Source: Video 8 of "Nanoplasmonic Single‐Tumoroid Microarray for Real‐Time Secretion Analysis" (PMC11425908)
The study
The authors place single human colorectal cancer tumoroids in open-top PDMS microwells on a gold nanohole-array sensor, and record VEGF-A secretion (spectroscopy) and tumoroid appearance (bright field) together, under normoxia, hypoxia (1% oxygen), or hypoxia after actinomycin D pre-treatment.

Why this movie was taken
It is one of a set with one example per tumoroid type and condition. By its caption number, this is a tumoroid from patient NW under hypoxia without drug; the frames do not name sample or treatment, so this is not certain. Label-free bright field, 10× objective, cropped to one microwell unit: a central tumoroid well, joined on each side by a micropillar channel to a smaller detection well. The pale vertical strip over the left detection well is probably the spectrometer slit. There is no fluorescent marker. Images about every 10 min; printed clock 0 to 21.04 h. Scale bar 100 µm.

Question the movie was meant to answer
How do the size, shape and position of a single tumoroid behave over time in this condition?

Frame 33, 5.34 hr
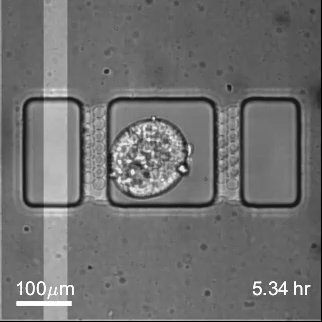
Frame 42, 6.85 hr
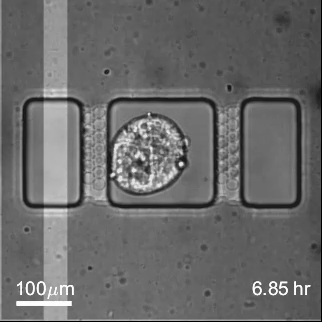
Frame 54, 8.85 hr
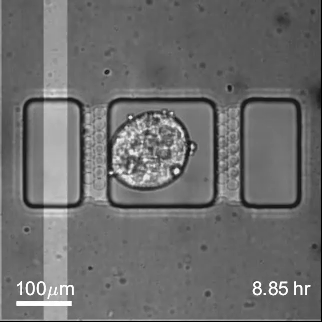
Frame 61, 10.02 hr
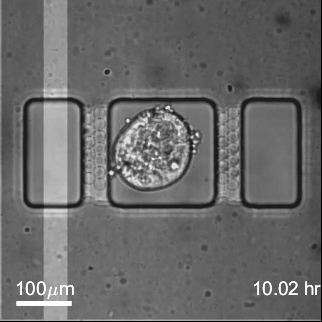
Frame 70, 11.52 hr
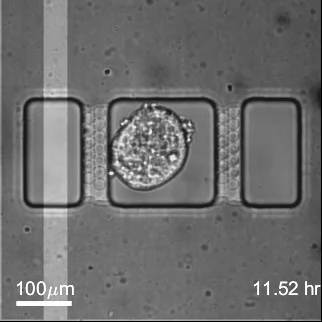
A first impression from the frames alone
Bead and cap separate by more than a rigid roll should allow. Seen: at 5.34 h the bead and cap both protrude from the silhouette, roughly 35-40 µm apart by my estimate from the contact sheet. The bead then lies inside the outline, and their projected separation is roughly 50 µm at 8.85 h, about 60 µm or more by 10-13 h and over 80 µm at 15 h. Established geometry: projected distance cannot exceed true distance in a rigid body, and two bodies on the silhouette should lie near the same plane. Inference: simply rolling the bead over the surface is not enough. Cells in the outer layer may have flowed or sheared, the tissue may have stretched locally, or the bead may have been taken back between or into neighbours. Growth of the cap cluster and a wrong bead identity could inflate the value.

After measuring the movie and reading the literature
A rolling tumoroid makes two surface specks separate
In one movie of one mini-tumour, two surface specks drift apart in the picture from about 39 to 77 micrometres; a slow roll out of the picture plane can explain most of this, but the rigid fit is imperfect and, with no depth measurement, some real tissue movement cannot be ruled out.

What cannot be settled comes first: there is no depth, no cell label and no second tumoroid with comparable landmarks, and a strictly rigid body does not pass the power test. The claim concerns one bead-cap pair in one movie.

A small refractile bead and a pale cap sit close together on the open side of this tumoroid at 5.3 h and look far apart at 15 h. The movement is real. The bead was followed through every frame, and its projected distance from the cap grows from 39 µm to 53 µm at 8.85 h, 66 µm near 10 h and about 77 µm at 15 h. Growth of the cap is not the main reason, because a satellite beside it also draws away from the bead.

Must the tissue have flowed? The first reader argued that bodies on the silhouette share one depth. Bodies standing proud of the surface need not. One set of positions for six landmarks, turned freely in each of 19 frames (33-75), reproduces them to about 1 px, or 2 µm. The bead and cap are then truly 67-72 µm apart throughout; early on much of this lies along the line of sight, and rolling turns it into the picture plane. The rise to 66 µm therefore does not by itself require relative movement.

The measurements against a rigid roll are several. The other landmarks alone mispredict the bead by 4.6 px. Adding it costs 31, where a synthetic rigid bead costs 1-6 and many sliding or sinking beads cost about as much as the real one. With tighter limits it costs 46, and extended to frame 91 it costs 45-73, with single errors up to 6 px. The fitted heights of bead and cap are stretched. By 15 h the projected distance exceeds the fitted chord; growth, elongation and a larger cap may fill the gap, by inference. On the other side, the upper-left body misfits as badly per datum, and late fits without the bead are also poor, so nothing singles out the bead. I put about 0.6 on rolling with mild deformation, 0.22 on local flow or sliding and 0.13 on sinking.

Five other movies at sampled frames offered no comparable pair, so repeatability is untested. The source paper plots area and centroid displacement; rotation is absent from the parts read, and several figures were not opened. Rotation of whole organoids is already described. The practical lesson is modest: centroid tracks miss turning, and distances between rim bodies should not be read directly as tissue flow.

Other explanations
1. Surface flow or sliding of the bead or cap (about 0.22). For: the bead's added cost (31) is near synthetic slides (40 degrees in one direction 19-22, 60 degrees 38-42; in another direction 43-55; on the mirror solution 12-18 or 54-55); tight-limit and late fits worsen. Against: 1-px fit for frames 33-75; other landmarks misfit too. 2. Bead sinking in or being engulfed (about 0.13). For: fitted radius 0.85 R; a synthetic bead sinking by half costs 19-37. Against: it returns toward the rim by frames 97-102 and stays bright; no membrane or depth marker, so untested. 3. Cap growth alone or wrong bead identity (about 0.05). Against: continuous track and rising satellite distance; cap growth may add several µm late. 4. Stage drift or splicing: excluded by a check for changes of this size.

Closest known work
Nearest, opened (passages): PMC6514079, chicken intestinal organoids in Matrigel, time-lapse; most organoids that do not migrate far rotate. Same: whole-organoid rotation. Differs: Matrigel, normal embryonic epithelium, no surface-landmark fit. Also opened (passages): PMC7903752, light-sheet tracking showing uniform rotation of the organoid monolayer; differs: nuclear markers, pancreas and cholangiocarcinoma organoids. Left as new: only one colorectal tumoroid in an open microwell whose apparent landmark separation is largely a projection effect. Abstracts only, not opened: PMC10903482 (rotation in mammary alveoli), PMC8085119 and PMC7448217 (engulfment of apoptotic cells by non-professional phagocytes), PMC11820107 (side-view spheroid imaging).

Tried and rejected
Variance-threshold segmentation failed and was replaced by a polar path outline, less reliable near walls and at late frames. My first reading of the angles was that a rigid roll was excluded; the 3-landmark fit (0.5 px) overturned it, but has little power: two-landmark versions fit anything. Six-landmark fits, leave-one-out and synthetic beads were run for power; the synthetic tests used only the loose limits and frames 33-75. Bead width was rejected as a depth cue: no focal calibration.

